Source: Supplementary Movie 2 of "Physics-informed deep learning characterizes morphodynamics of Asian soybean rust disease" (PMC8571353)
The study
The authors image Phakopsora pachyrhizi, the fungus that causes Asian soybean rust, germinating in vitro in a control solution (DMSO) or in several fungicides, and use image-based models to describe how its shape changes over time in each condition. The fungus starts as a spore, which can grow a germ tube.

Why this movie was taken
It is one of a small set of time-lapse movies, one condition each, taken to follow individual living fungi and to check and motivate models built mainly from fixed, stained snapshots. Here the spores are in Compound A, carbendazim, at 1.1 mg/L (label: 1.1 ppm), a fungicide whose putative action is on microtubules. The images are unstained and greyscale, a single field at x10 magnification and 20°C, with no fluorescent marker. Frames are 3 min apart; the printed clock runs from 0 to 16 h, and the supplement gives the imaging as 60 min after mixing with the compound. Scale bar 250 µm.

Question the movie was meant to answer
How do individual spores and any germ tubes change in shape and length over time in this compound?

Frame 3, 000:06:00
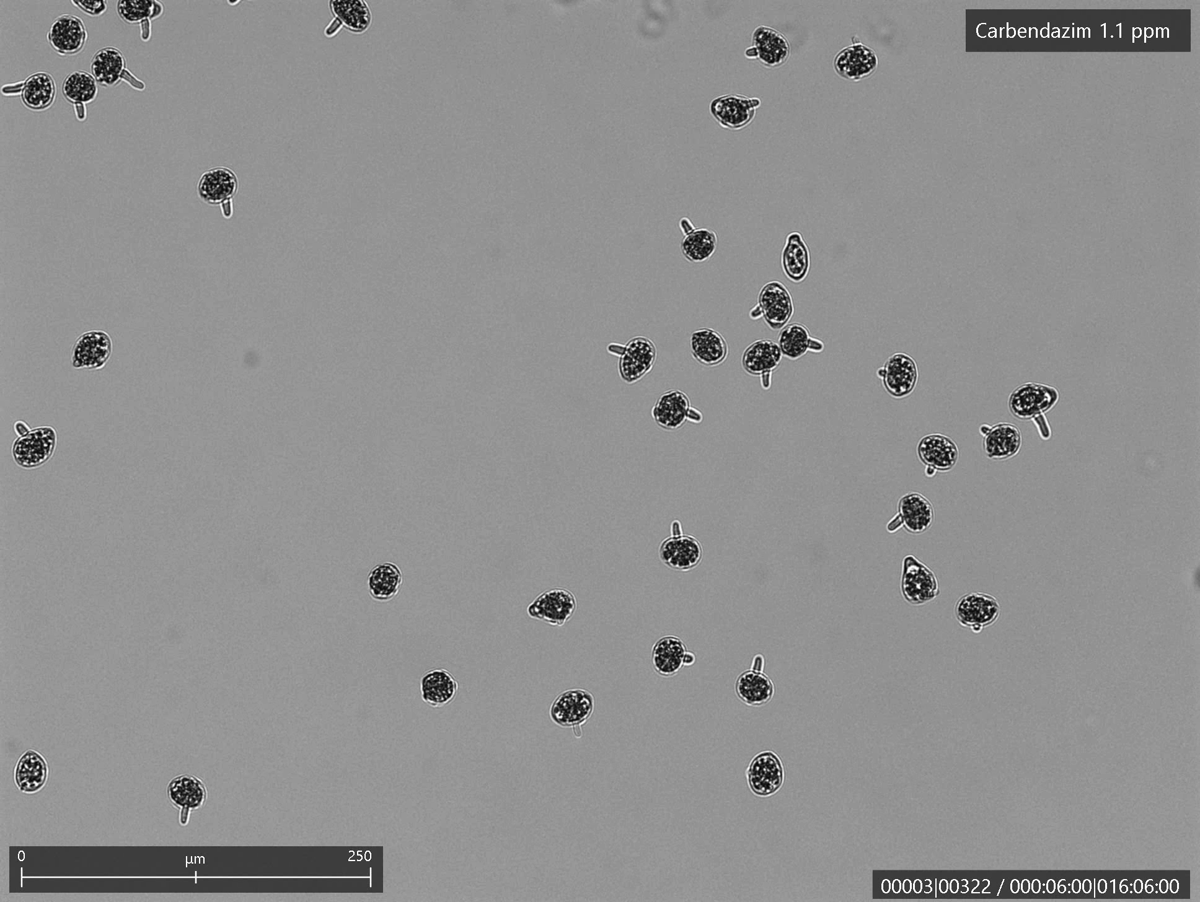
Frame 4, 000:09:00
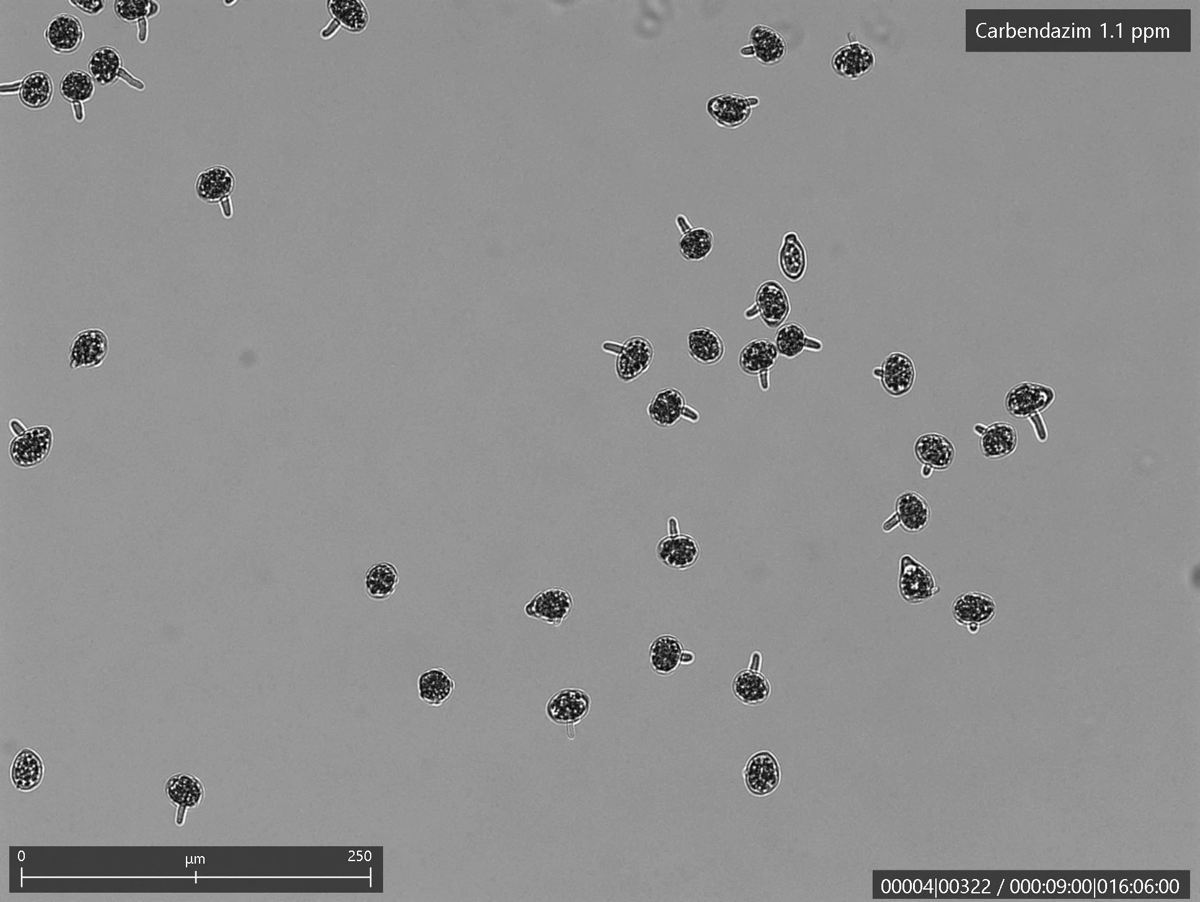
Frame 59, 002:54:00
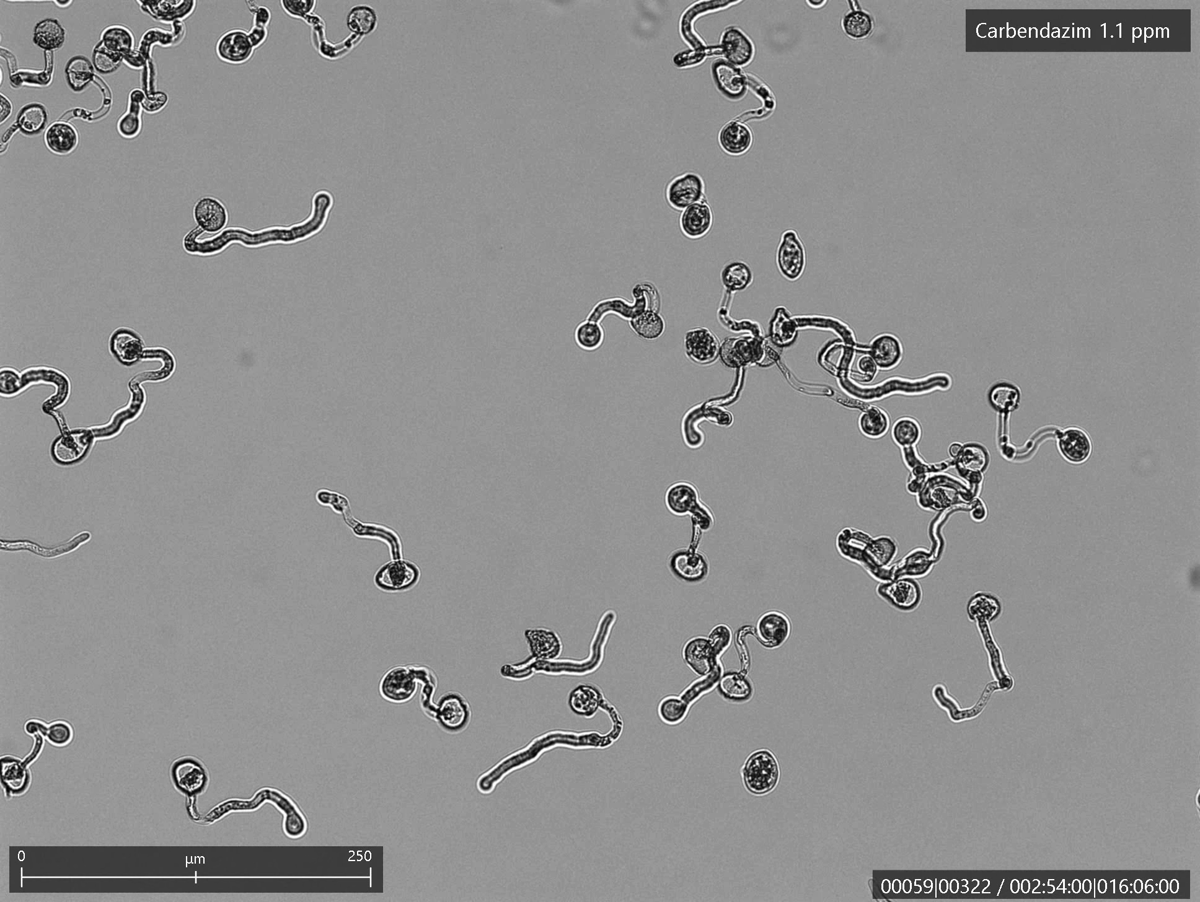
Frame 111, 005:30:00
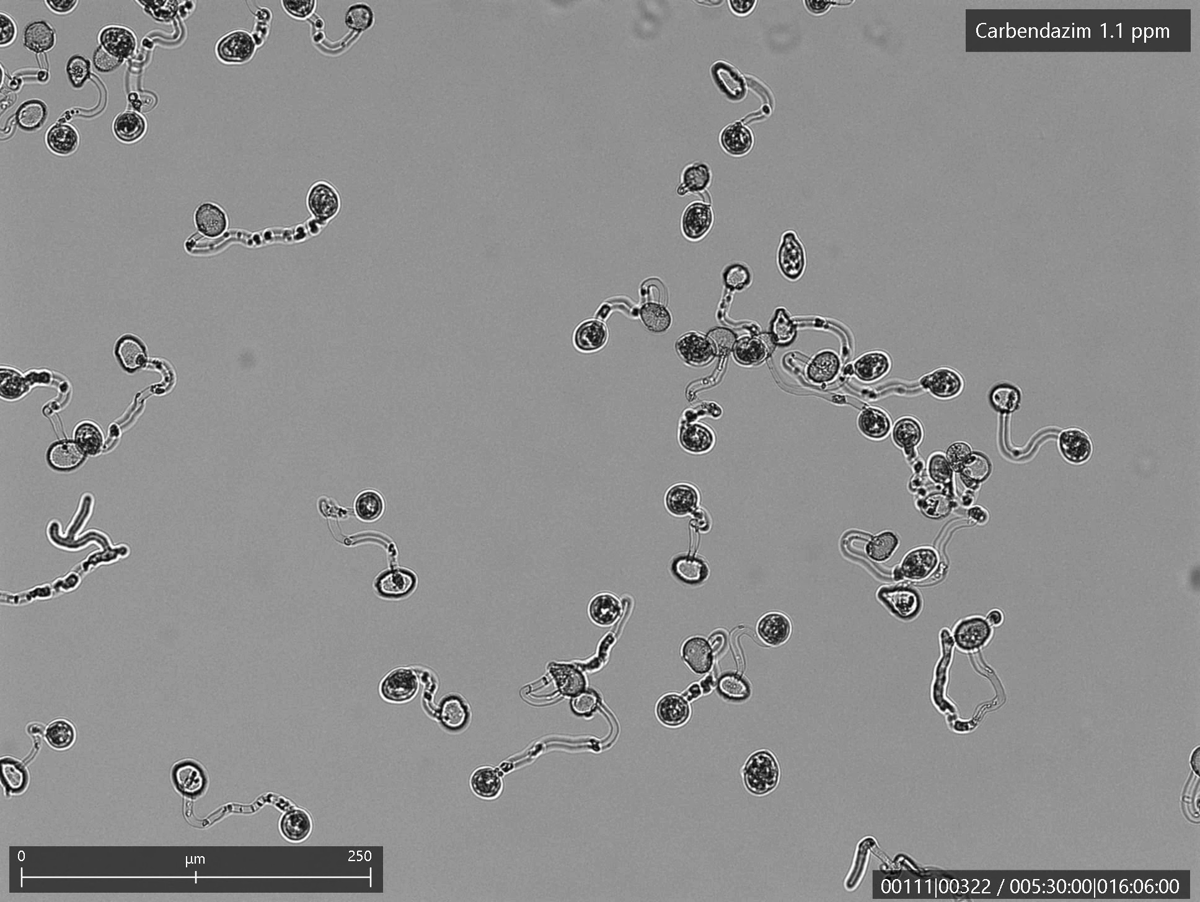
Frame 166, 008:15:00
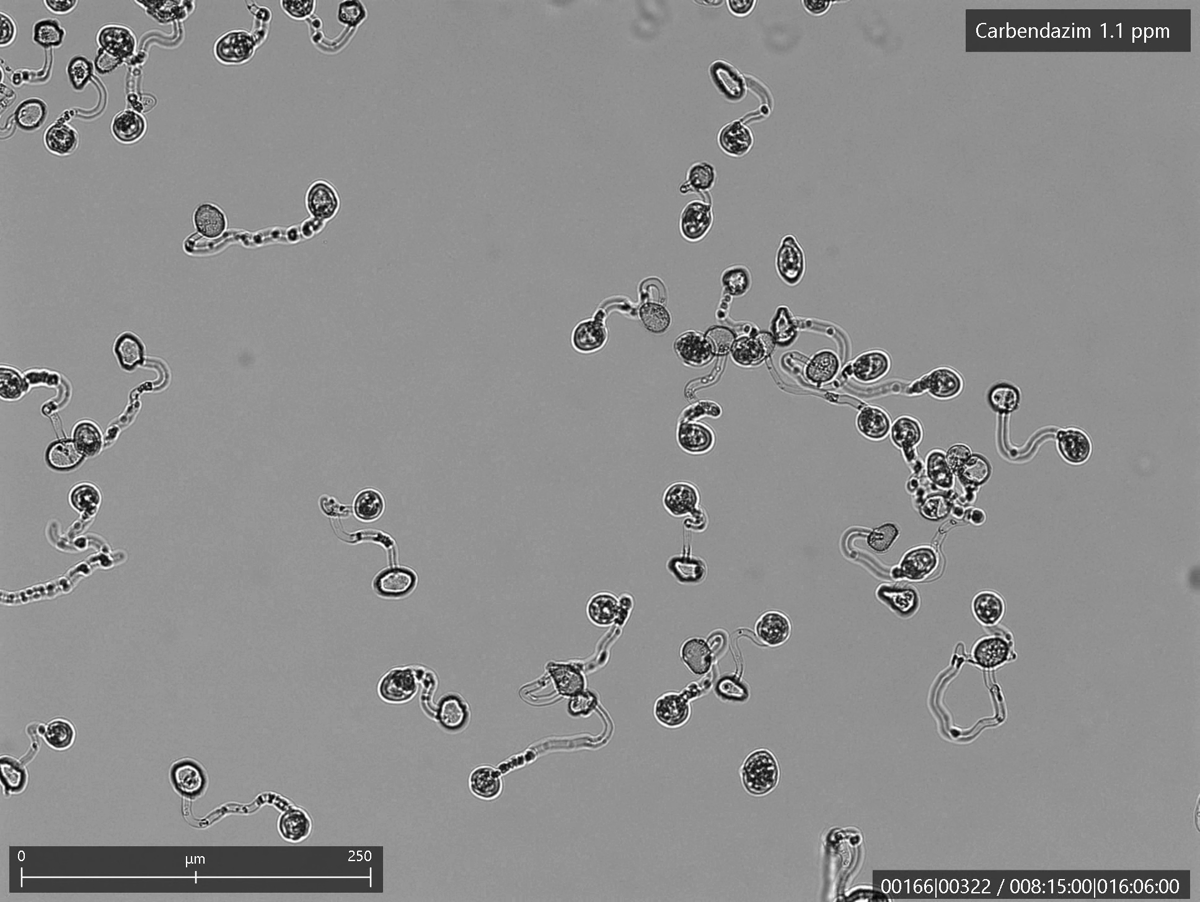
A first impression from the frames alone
Stalled apices are abandoned and a new tip just behind them makes the terminal body. Seen: a small side bud arises about 10 µm behind a stalled tip at about 3:40, swells by 4:30 and is filled by 5:00, while the old apex stays as a stub. A neighbouring fungus does the same. Inference: the original apex lost the ability to become the body, but the cell could still place a new polarity site close by. This suggests that the commitment to swell and the identity of the apex are separable. The compared DMSO tubes ended directly in bodies without side branches.

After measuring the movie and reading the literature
Stopped rust tubes branch before swelling
In the single carbendazim movie, 4 of about 33 soybean-rust bodies formed on a side branch that grew out behind a tip that was then left as a stub, instead of on the original tip.

What could not be tested comes first. There is one carbendazim field, no markers and no replicate, so neither the drug as cause nor a microtubule mechanism is shown, and the direct contrast with DMSO is not significant (4 of about 33 versus 0 of about 21, p = 0.15).

A rust germ tube in vitro normally ends by swelling at its tip into a round body, presumably an appressorium, as the tube behind empties. In the carbendazim movie 4 of about 33 bodies, perhaps 6, arise by a detour (by eye).

The reader's main case is real. The lower-centre tube grows until about frame 67 and its tip then stays put. At frame 73 a bump appears on the side wall 12-14 µm behind it. The bump lengthens as a narrow tube for about half an hour, rounds at its own end from frames 82-84 and fills while the parent tube drains at frames 95-101. The old tip remains as a stub. The fungus is isolated, and drift or splicing does not explain it.

The lower-centre-left fungus is similar, not identical: one bump fails, and a second, over an hour after the stop, becomes a bent tube with a terminal body. A tube at the left edge branches twice in succession. At lower right the side bud touches the fungus's own spent hull, and an outgrowth on the far side makes the body; passage through the hull is likely but unproven. That the stall precedes the bud is measured only in the first case and seen by eye in the second.

Benzovindiflupyr gives 0 of about 42; pooling it with DMSO gives p = 0.012. PIK-75 forks early near the spore, a different pattern. Many compound X tubes stop without visible side tips, so stopping alone does not bring on branching.

The inference needs trimming. In all four cases the branch grows as a tube before it swells. The body therefore does not need the original apex, but no commitment to swell is shown at the old tip, still less its transfer. Subapical branching followed by ordinary terminal swelling is enough.

The nearest paper opened is the source itself. It gives branching to Compound B and bends and stunting to Compound A; its Supplementary Fig. 4 movie curves end before the main event. Figs 1, 3, 4 and the image of Supplementary Fig. 5 remain unopened because the calls ran out. Searches found no such sequence in this fungus, but no outside paper was opened. Replicate fields with nuclear, septal and polarity markers would decide.

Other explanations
1. Crossing or separate tubes: rejected for cases 1-3 (under 3%); buds start as wall bumps on isolated tubes.
2. Splice or drift artefact: rejected (under 2%); shifts below 1 px and no identical frames in 60-121. Pivoting and focus changes blur stall timing in case 2.
3. Rare ordinary branching of late or slow germlings, unrelated to the drug: about 40%. For: the DMSO sample is small and non-significant, and the clear cases finish late. Against: slow benzovindiflupyr tubes end terminally, 0 of about 42.
4. Commitment to swell made at the old apex and moved: about 10%. No test possible without markers; the tube phase counts against it.
5. Obstruction at the tip: unlikely for cases 1-3, in open field; possible for the lower-right fungus beside its own hull (about 5%).

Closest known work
Nearest paper opened: PMC8571353 (source; opened by keyword). Same movie; reports stunting and bends for carbendazim and branching only for PIK-75. Left over as new: the late subapical side tips that carry the body, 4 of about 33.
Not opened, search openings only: PMC10881174 (Magnaporthe Tea4: branch initiation and appressorium remodelling; another fungus, no drug, no abandoned apex in the opening); PMC2276476 (Colletotrichum appressoria without the cell cycle; no side branches in the opening); PMC12387980 (Neurospora new apices in branching and after injury; no infection body); PMC3036848 (Phakopsora beta-tubulin, benzimidazole target; sequence only).
From memory, untested leads: microtubule inhibitors cause wandering tips and subapical branching in other fungi; rust appressoria can form on side branches. No outside paper was opened, so novelty against the literature is weakly tested.

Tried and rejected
Against the reading: DMSO contrast p = 0.15 (0.07 with the doubtful cases); 27-29 of 33 carbendazim bodies not lateral; stall before bud measured in only 1 of 4; compound X and one benzovindiflupyr tube stop without branching. A DMSO body beside a spore looked lateral but is the terminal end of a neighbouring tube. Carbendazim fungi at (700,420), (700,520) and (710,200) are bends, loops or a spore papilla, not counted. The crowd at (950,480) is not legible. A check's crop missed the second fungus; redone in a check. The first Fisher run used a guessed 50 for benzovindiflupyr; replaced by about 42. The late-frame census relies on empty stubs staying visible, as in all 4 known cases. The call limit stopped a full-text read and the remaining figures.

